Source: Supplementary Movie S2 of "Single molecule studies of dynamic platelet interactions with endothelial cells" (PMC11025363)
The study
The authors build a microfluidic vessel-on-a-chip lined with human endothelial cells, add human platelets, and use fluorescence and super-resolution microscopy to examine how platelets interact with intact or stressed endothelium under static and flow conditions.

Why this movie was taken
It is a live test of the chip with platelets. A monolayer of HUVEC/TERT2 human endothelial cells was perfused with platelet concentrate diluted 1:10 in culture medium, driven by hydrostatic force (only one tube connector filled). The medium contained anti-CD41 antibody conjugated to Alexa Fluor 488 (1:100); CD41 is part of the platelet surface complex GPIIb/IIIa. Single grayscale panel, brighter meaning more fluorescence; no endothelial stain is mentioned. Acquired at 0.1 Hz (one image per 10 s); the file appears to repeat images, and no clock is printed. Scale bar 15 µm. Flow direction and focal height are not stated.

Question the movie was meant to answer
How do CD41-labelled platelets behave over the endothelial monolayer in the chip?

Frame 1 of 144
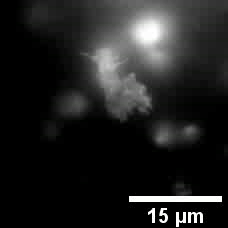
The system is a layer of human endothelial cells lining a microchannel, with platelets passing over it in a gently driven flow. Only the platelets are labelled: anti-CD41 binds the integrin GPIIb/IIIa on their surface, so the endothelium beneath is unseen and the signal reports where platelet membrane is, not whether the integrin is active. Healthy endothelium normally keeps platelets quiet by releasing nitric oxide and prostacyclin and by covering the collagen beneath it. Where that fails, or where von Willebrand factor is displayed, platelets attach, extend filopodia, flatten into lamellipodia and recruit others through GPIIb/IIIa and fibrinogen. The movie asks which of these behaviours occur here.

Some platelets are already attached and activated at the start. A sharply focused, ragged patch about 12 µm long has spread on the surface; resting platelets are only 2–3 µm across, so it is probably two or more spread platelets joined together. Thin spikes at one end look like filopodia, and the lobed opposite edge resembles ruffled lamellipodia. Around it, rounder, blurred bodies are probably less spread platelets at other heights, and the brightest may be a small aggregate above the focal plane. One frame cannot show which are moving, or whether the patch sits on endothelium or in a gap.

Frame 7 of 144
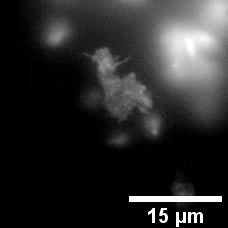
The platelets now separate into two populations: one firmly adherent patch, and others drifting or loosely held above it. Because images are repeated, this interval holds only three distinct moments, about 20 s. Across them the spread patch keeps its outline and position, with its filopodia rooted in the same places, as expected if integrins and a cross-linked actin skeleton anchor it against this gentle flow. Its upper end dims only because a bright body that was overhead has moved away.

The rounder platelets, by contrast, are rearranged at every new image, so most are not firmly attached; at 10 s spacing their paths and flow direction cannot be read. A blurred mass about 10 µm across has now come into view beside the patch, probably a platelet aggregate passing above the surface. A small platelet also lies at the patch's lower edge, but whether it is being captured or just passing overhead is unclear. A faint body farther off stays roughly in place, perhaps tethered.

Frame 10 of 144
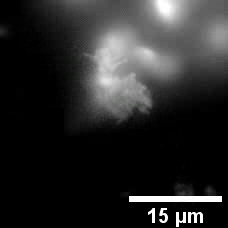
Most of the platelets around the patch are still exchanging with the flow, while the patch itself stays attached. Only one new image separates these frames, so this is about 10 s of change. The small platelet at the patch's lower edge is gone, along with its neighbour, which settles the earlier question: it was passing by, or at most briefly tethered, and was not captured. Whether it ever touched the patch is unknown. Stable joining normally needs the newcomer's GPIIb/IIIa to be activated so it can hold fibrinogen bridges, so even a real touch might not have held it.

The large aggregate has left its place beside the patch, and a blurred mass now lies over the patch's filopodial end and one flank. It could be the same aggregate or another, and its overlying light, rather than more CD41 on the patch, probably explains the brightening there. A compact bright spot at the patch's neck might be a platelet landing; only persistence would show that. The filopodia and lobed edge keep their shape, and the faint distant body remains, strengthening the idea that it is tethered.

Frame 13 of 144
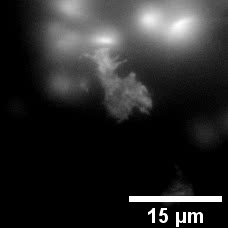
The attached platelets hold on while everything above them is swapped once more, again in a single 10 s step. The aggregate over the patch has been carried off, and with it the glow, so the brightening was overlying light and not CD41 gathering in the patch. The compact spot at the neck has gone too, so it was not a platelet landing stably. Seen clearly again, the patch keeps the same filopodia, narrow neck and lobed edge. It therefore neither spread nor retracted measurably in this step and is probably held by integrins, although 10 s is too short to tell whether spreading is finished or merely slow.

New platelets or small aggregates now lie along one flank, and a bright one sits just beyond the filopodial tip; whether it is touching is unclear. The faint distant body looks broader, with a thin projection toward the patch. This might be a filopodium or a stretched membrane tether on a weakly held platelet, but another platelet drifting in could look the same.

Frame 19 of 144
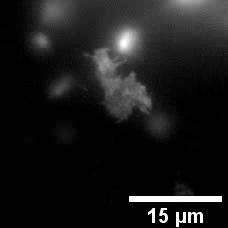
A few platelets now seem to linger near the attached patch instead of being swapped at every image, possibly the first sign of weak capture. Over two new images, about 20 s, an elongated body beside the patch's flank stays within a micrometre or two of its place and becomes better defined, and a fine thread persists between it and the patch. This could be a platelet held by a filopodium or membrane tether, but no connection is resolved. A blurred platelet near the lobed edge also remains for both new images, out of focus and perhaps above the surface.

Exchange continues elsewhere: the bright body beyond the filopodial tip left without joining, and another now lies over or beside the side filopodia. Those spikes keep their positions, so the patch remains firmly anchored. The distant body has shrunk to a fixed, textured core and its projection has nearly faded, so its earlier broadening was probably a passing platelet rather than spreading.

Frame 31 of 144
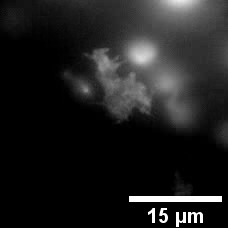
A platelet beside the patch now behaves as if tethered to the surface. Over four new images, about 40 s, the tip of its fine thread stays fixed roughly 3 µm short of the patch, while the elongated body first holds about 4 µm away, then moves in and swings round. It now has a bright point at that anchor and a blurred tail pointing away. The platelet therefore seems held near the endothelial surface rather than to the patch. The closing gap could reflect actomyosin shortening a filopodium, or a slack membrane tether swinging in variable flow. A hair-like process on the patch's facing edge is now clearer, perhaps a growing filopodium.

Capture remains selective: the platelet near the lobed edge left within one image, so its lingering was transient, and newcomers along that flank are blurred and unproven. The distant body's projection has returned in the same place and lasted three images, so I was probably wrong to attribute it to a passing platelet; a filopodium fits better.

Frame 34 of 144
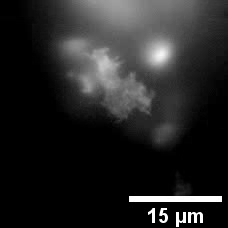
The patch's edge now looks dynamic even though its body stays anchored. In this single 10 s step, the side filopodia at the narrow end change from a few longer, branched spikes into a fringe of short ones, and a small tuft appears on the lobed edge. Filopodia can lengthen, shorten or fold within seconds as actin turns over or flow bends them, so probably only the adhesive core is fixed. Haze from platelets overhead brightens this end and could hide fine tips, so one image is not proof. The hair-like process on the facing edge is faint in this haze but can still be traced in the same place, so it has probably not retracted.

The neighbouring platelet keeps its place while its body blurs and changes shape, consistent with tethering without flattening. The flanking newcomers have gone and others have arrived, so they were not captured. The distant body and its projection persist, supporting attachment.

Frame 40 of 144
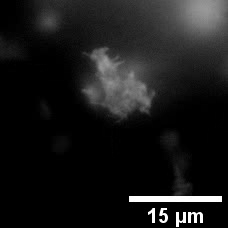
The tethered platelet swings in against the attached patch while its anchor on the surface appears to hold. Over two new images, about 20 s, it first stands upright beside the patch as a narrow, curved body with a dark gap between them. It then broadens, and its inner end overlaps the patch's lower flank, while a short bright point faces outward. That point lies within about half a micrometre of the earlier anchor, so the platelet has probably pivoted toward the patch rather than let go. Fibrinogen bridging between activated GPIIb/IIIa could make such a contact, but overlap without bonding would look similar, so persistence is the test.

With the overhead platelets gone, the patch again shows its longer, branched side filopodia, so haze probably hid some of their tips. The small tuft on the lobed edge has persisted, so it is probably a real protrusion, and the hair-like process stays in place. The deep notch in the lower margin also looks slightly shallower, perhaps because membrane is beginning to advance into it. The distant body's process now reaches about 4–5 µm, through filopodial growth or a platelet lying along it. The free platelets continue to be replaced.

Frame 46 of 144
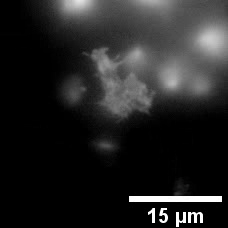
The tethered platelet has not joined the patch; it is pivoting about a fixed anchor on the surface. Over two new images, about 20 s, its body swings from the patch side to the far side, reopening the gap, while its bright tip stays about 3 µm from the patch. The apparent joining was overlap. A small adhesive contact, perhaps a few integrins, could hold a platelet this way without letting it flatten. GPIb on von Willebrand factor is another candidate, though in other work it starts platelet adhesion mainly at shear rates of about 1000 per second and above [PMC8876638], probably far more than here. The swing may reflect varying local flow, thermal tumbling or bumps from passing platelets.

The spread patch remains anchored, but its edge is not static: the notch in its lower margin is filling in, having lost roughly half a micrometre of depth compared with the earliest clear images, as a short lamellipodium might do. The hair-like process facing the tethered platelet persists. A thin strand now runs from the side filopodia toward a newly arrived platelet, possibly a new tether, though one image cannot exclude overlap. The distant body's process persisted for one image and then vanished, leaving the core, so a loosely held platelet now seems likelier than steady filopodial growth.

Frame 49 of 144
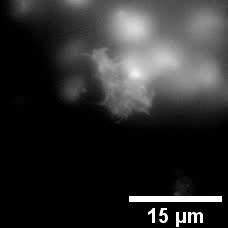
Platelet traffic thickens over the attached patch, but nothing has clearly joined it in this single 10 s step. A compact, bright body now sits over the tip of the lobe that faces the side filopodia, about 3 µm from where the newly arrived platelet was. It may be that platelet swinging inward on the thin strand I suggested was a tether, or simply another one passing. The strand itself is lost in haze, so the tether remains unproven. Earlier bright spots here left within one image, so only persistence would indicate capture.

The pivoting platelet stays on the far side of its anchor, with the tip still in place. This fits a small, durable adhesion that has not triggered spreading. The patch keeps its narrow end, facing process and lower margin, so its brightening is probably overlying light rather than added CD41. A small platelet below it has gone, while the distant core persists, its faint extension perhaps visible again.

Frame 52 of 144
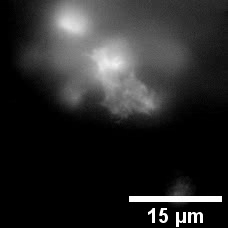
The free platelets have been swapped yet again, and the compact body over the patch's lobe was not captured: within this one 10 s step it is gone, and the lobe's bare edge is visible beneath. The tether I suggested from the side filopodia therefore has no support; overlap is the simpler reading. A new bright body now sits over the patch's narrow end, lighting sharp texture in the neck. It may be a platelet touching the patch, but earlier spots there lasted only one image.

The neighbouring platelet remains, but its body has slipped about a micrometre and the bright tip that marked its anchor is no longer distinct. A weak adhesion may be sliding or breaking and re-forming, or the tip may be tilted out of focus. The patch keeps its filopodia and ragged lower margin, so it stays integrin-held, probably without fresh spreading. The distant core looks broader and hazier, more likely from a platelet passing over it than from spreading so quickly.

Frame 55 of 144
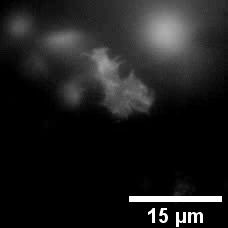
The attached patch again outlasts the platelets passing over it, and none of them has joined it. In this single 10 s step the bright body over its narrow end has left, so that platelet was not captured, and the patch's signal falls back with it, so the brightening was overlying light. The edge now seen clearly has been reshaped: the side filopodia are shorter than in the early images, the rounded knob on the facing lobe has become a thin point, and the notch in the lower margin is largely filled. Local actin turnover could do this while integrins hold the body in place. A surface that holds spread platelets yet recruits no lasting partners probably supplies too little agonist, such as ADP or thromboxane, to activate GPIIb/IIIa on newcomers, perhaps because flow dilutes it or the endothelium inhibits them; many may also pass too high to touch.

The neighbouring platelet stays within about a micrometre as a compact, blurred body, its anchor tip still indistinct. This favours a tether that has slipped or tilted over detachment, without spreading. The distant platelet is back to its small, faint core, supporting a passing platelet as the cause of its earlier broadening.

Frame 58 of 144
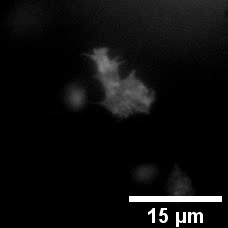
The traffic above the surface has largely cleared in this single 10 s step, leaving mainly the platelets that are attached or held. The large aggregate and the bodies near the patch's narrow end have all been carried off, so none was captured. With so little haze, the patch can be compared fairly with its early state: it covers the same area, about 56–58 µm², and its far edge has not moved, but the notch in its lower margin has filled by roughly 0.8 µm and its side filopodia have shortened to a comb of small spikes. It is therefore rearranging its edge without net spreading, as if a lamellipodium fills some bays while nearby protrusions draw back.

The fine process about 2–3 µm long on the patch's facing edge, seen repeatedly before, runs almost to the neighbouring platelet. It is probably a lasting filopodium, though a membrane tether between them is possible; no contact is resolved. That platelet has shifted by under a micrometre and is rounder and still blurred, so it remains held but has not flattened.

The distant platelet again looks broader, with a pointed end toward the patch, and a second blurred body lies beside it. Its repeated broadening and shrinking fits a tethered platelet tilting in and out of focus as well as it fits passing platelets.

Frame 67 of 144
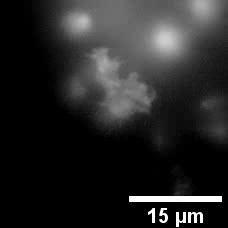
Flow brings a fresh wave of platelets and probable small aggregates over the surface, yet none is captured by the attached patch. Over three new images, about 30 s, a blurred body over the patch's lobed edge, another beyond its narrow end and two beside its flank each come and go within one image. A new one now veils the lower margin. More traffic therefore brings more encounters but no lasting adhesion, consistent with newcomers whose GPIIb/IIIa stays mostly inactive, though many may pass too high to touch.

The patch keeps its outline. Its end spike and pointed lobe look blunter only in the latest, haziest image, so retraction is unproven. The neighbouring platelet wanders 1–2 µm and changes shape but is never swept away, as expected of a tether without spreading. The facing process persisted for two images without visibly joining it, then was lost in haze.

The distant platelet's second companion left at once, and its core persists. A faint extension toward the patch returned in the last two images, favouring a movable process on a tethered platelet.

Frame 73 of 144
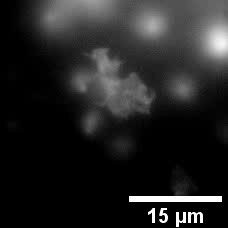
The tethered platelet appears to be still held at the surface spot where it was first caught. Over two new images, about 20 s, its body moves back toward the patch and its bright tip reappears roughly 3 µm from the patch edge, near the earlier anchor. The tether therefore probably tilted out of focus rather than slipping. A blurred body now fills part of the gap, but no contact is resolved, and earlier apparent joining was only overlap.

The patch's end spike is distinct again, so its blunting was haze. The facing lobe, however, stays rounded now that the haze has thinned, so its thin point has been drawn in or absorbed into a broader lamella, and the side filopodia project less. In other work, platelets that spread by lamellipodia lose most of their filopodia within about four minutes [PMC4776100], and this patch may be doing the same.

The distant platelet has kept its pointed process for both new images, and its textured base is now about 4.5 µm wide, against about 3.5 µm in earlier images of similar brightness, with a small outward spike. This supports attachment and probably early spreading, though its earlier broadenings reversed.

Free platelets were replaced at each image. A newcomer below the tethered platelet has a sharper lower tip, perhaps a new surface contact, but only persistence would show capture.

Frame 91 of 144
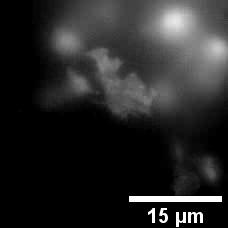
The surface seems to have captured another platelet, beside the distant one rather than on the large patch. Over six new images, about 60 s, a small platelet appears roughly 4 µm from the distant core and stays for the last five, at least 40 s, while other free platelets are replaced. It begins compact, then lengthens and tilts around a bright lower end that barely moves. This resembles the first tethered platelet: probably a small adhesion, through a few integrins or GPIb on von Willebrand factor, that resists gentle flow without triggering spreading. A link to the distant platelet is possible but unresolved.

The first tethered platelet still pivots near its anchor. On the patch, the gaps between the side filopodia have filled so that the narrow end now finishes in a blunt lobe with only tiny points, as if a lamellipodium has grown between the spikes. The sharper-tipped newcomer below the tethered platelet left within one image, so it was not captured. The distant platelet's outward spike did not clearly persist, but its base stays about 4.5 µm wide in the clear images with a flat, textured look, which strengthens the case that it is spreading.

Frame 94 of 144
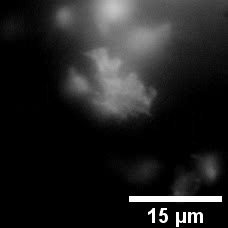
The newly captured platelet beside the distant one passes another test: in this single 10 s step its bright lower end stays put while nearly every free platelet is replaced, extending its stay to at least 50 s. Its upper part has broadened and now shows a thin point toward the patch, perhaps a filopodium, though a tilting body would look similar. Holding one small contact while the rest moves still fits tethering without firm spreading. The distant platelet keeps its broad core and a short stub pointing toward the patch; the blurred body that lay beyond this stub has gone, so it was probably another platelet passing and not part of the process.

The patch stays anchored. With the neighbouring bodies gone, the tuft on its broad end away from the first tethered platelet resolves into a hooked process about 1–2 µm long, probably a curved filopodium or ruffle. Its lower flank looks brighter and blurred, more likely from a platelet overhead than from one joining. The first tethered platelet barely moves, and haze hides any contact with the patch.

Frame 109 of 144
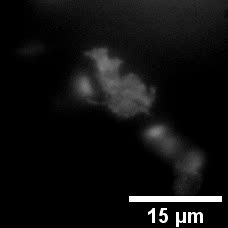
The second captured platelet has lost its separate foothold, and may now be drawn against the distant platelet. It held its place for two more images, a stay of at least 70 s, with an arc of signal leading toward its neighbour. It then vanished from that spot, and the distant platelet became a column about 6–7 µm long; in the latest image a brighter body caps the faint core. A weak contact may have broken while a filopodium or integrin bond kept the two together. Alternatively, the platelet washed away and the column is the distant platelet's own movable process, later covered by another platelet.

The patch's hooked process persists through all five new images, about 50 s, so it is a stable protrusion. The lower flank dimmed at once, confirming overhead light. The first tethered platelet shifts about a micrometre, still separated by a gap, while the patch's thin process reaches beneath it without resolved contact.

As the overhead traffic clears, two blurred bodies line up between patch and distant pair. One image cannot distinguish a platelet string from chance alignment.

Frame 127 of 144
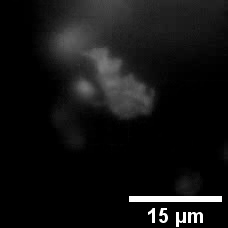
The distant platelet pair has come apart, exposing a weak bond between platelets or between the upper one and the surface. The brighter cap stayed on the faint core for about 40 s, tilting and rounding up while free platelets were replaced, then disappeared within one 10 s step. The core dimmed at that moment but remains in place. A separate platelet, perhaps the second captured one, was therefore probably held by a few reversible bonds that flow broke, while the core kept its own anchor. The cap could instead be a movable part of the distant platelet that swung out of focus.

The two bodies between patch and pair shifted at once and were gone by the next image, so they were chance alignment rather than a platelet string. Large, blurred probable aggregates passed over without being captured. The first tethered platelet stayed within about a micrometre of its place, still unflattened and apart from the patch. The patch keeps its hooked process, while its margin has become smoother and its surface texture fainter. Its far edge is as sharp as at the start, so slight defocus alone probably does not explain this; flattening of ruffles and filling between spikes fit better.

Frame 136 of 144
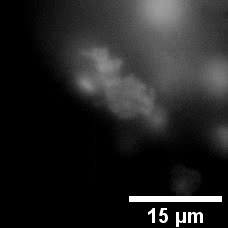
The spread platelets stay anchored as a fresh wave of platelets or small aggregates passes above the surface. Over three new images, about 30 s, the blurred bodies beyond the patch's flank and below its broad end are rearranged each time, so none shows stable capture. A small, somewhat better defined platelet now abuts the broad end, just below the hooked process. It could be making contact, but it appears only in the latest image, and earlier neighbours there left. Overlying light probably explains the patch's softer, brighter look in that image, since its outline has not changed.

The first tethered platelet remains within about a micrometre of its place, now elongated and tilted. Haze fills its gap to the patch, so contact is unproven.

With the cap gone, the distant core stays put as a dim, textured body at least 4 µm across, wider than a resting platelet and about as wide as it was before the cap arrived. It is therefore probably a thin, partly spread platelet, though it shows no clear further spreading here.

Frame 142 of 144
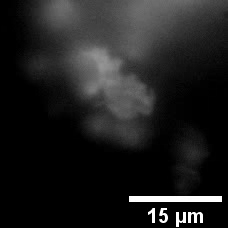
Platelet turnover continues over the surface, and the latest contact with the patch again proves transient. Over two new images, about 20 s, the small platelet abutting the broad end leaves in the first step. A body overlapping the patch's lower margin and a bright one farther off are likewise no longer where they were one image later. The hooked process and broad edge come through unchanged, so the spread platelets remain integrin-held without durable recruitment.

The first tethered platelet holds its place for one image. Then a blurred body about 4 µm across fills its gap to the patch, with a bright spot at its lower edge about a micrometre from where the platelet sat. It may have swung inward on its tether, or a passing platelet may overlie it; previous apparent joining was overlap, so bonding is unproven.

The distant core stays in place but dims, probably as overlying light is lost, and its faint, textured shape still fits a thin, partly spread platelet. A blurred platelet now lies beside it, seen once, so capture is unproven.

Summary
Platelets flowing over the endothelial surface fall into three states: free, tethered and spread. Counting three file frames per image, the movie lasts nearly 8 minutes. A patch about 13 µm long and 57 µm² in area, probably two or more spread platelets, is attached at 0 s and stays anchored to the end, as expected if integrins couple it to actin. Its edge is slowly remodelled: a fine process appears by about 70 s and stays, a tuft arises at about 110 s and becomes a lasting hook, a notch in the lower margin fills by nearly 1 µm between about 90 and 210 s, and the side filopodia merge into a blunt lobe by about 260 s. Its area stays steady where it can be measured cleanly. Free platelets and probable aggregates pass over it, usually replaced within 10 s, and none clearly joins. From about 40–60 s, one platelet stays beside the patch for roughly 7 minutes, pivoting about one anchor without flattening. A second is held near the distant attached platelet from about 260 to at least 330 s, then leaves that foothold. A cap on the distant platelet, perhaps the same cell, disappears by about 410 s. The distant platelet itself widens from about 3.5 to 4.5 µm at around 230 s and stays so in later clear images.

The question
The movie answers partly. CD41-labelled platelets mostly pass over the surface without lasting adhesion; a few tether for a minute or more, and a few are spread and firmly attached. Frames 1, 31, 91 and 142 show the lasting patch; 28, 58 and 112 show its edge filling in; 31 and 91 show the neighbouring tethered platelet; 91 and 94 show the second captured one. Frames 49–55 show bright bodies over the patch that came and went without joining it. Free platelets recur in the same place about as rarely as chance predicts. This is expected from transit alone: in the companion bright-field run, driven the same way, platelets averaged 5.8 µm/s, enough to cross this field in about 6 s. The initial attachment and spreading of the patch were not filmed. Without an endothelial stain, it could sit on cells, in a gap or on exposed matrix. Ten-second sampling and unknown focal height prevent measuring speed, flow direction or true contact rates here, and CD41 does not report integrin activation.

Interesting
1. One platelet stays tethered for minutes without spreading. A small integrin contact, or GPIb on von Willebrand factor anchored to the endothelium, could hold it below the activation threshold. In other work GPIb on von Willebrand factor starts adhesion mainly at shear rates of 1000 per second and above [PMC8876638], probably far above the shear here, so integrins seem likelier. Retention is fairly certain, the mechanism a guess. Faster imaging with an activation-specific antibody such as PAC-1, with GPIb or integrin blockade, would test it; anti-CD41 itself might alter adhesion.

2. The patch recruits no lasting partners. Little local agonist, or endothelial inhibition, may keep newcomers' GPIIb/IIIa inactive; many may simply pass too high. I am moderately sure of the observation. Adding ADP or blocking nitric oxide and prostacyclin, with confocal height measurement, would separate these.

3. Spread platelets remodel their edge over minutes, from spikes and bays toward a smoother margin, while the patch gains no clear area. This resembles the filopodia-to-lamellipodia transition seen in other work, where filopodia can vanish within about four minutes [PMC4776100] and activation of GPIIb/IIIa is proposed to be essential [PMC7281675]. Confidence is fairly high for the filled notch and merged side filopodia, because the patch's far edge neither moved nor blurred; it is moderate for the distant platelet, which the scale bar partly hides. TIRF with an actin label and Arp2/3 inhibition would test the mechanism.

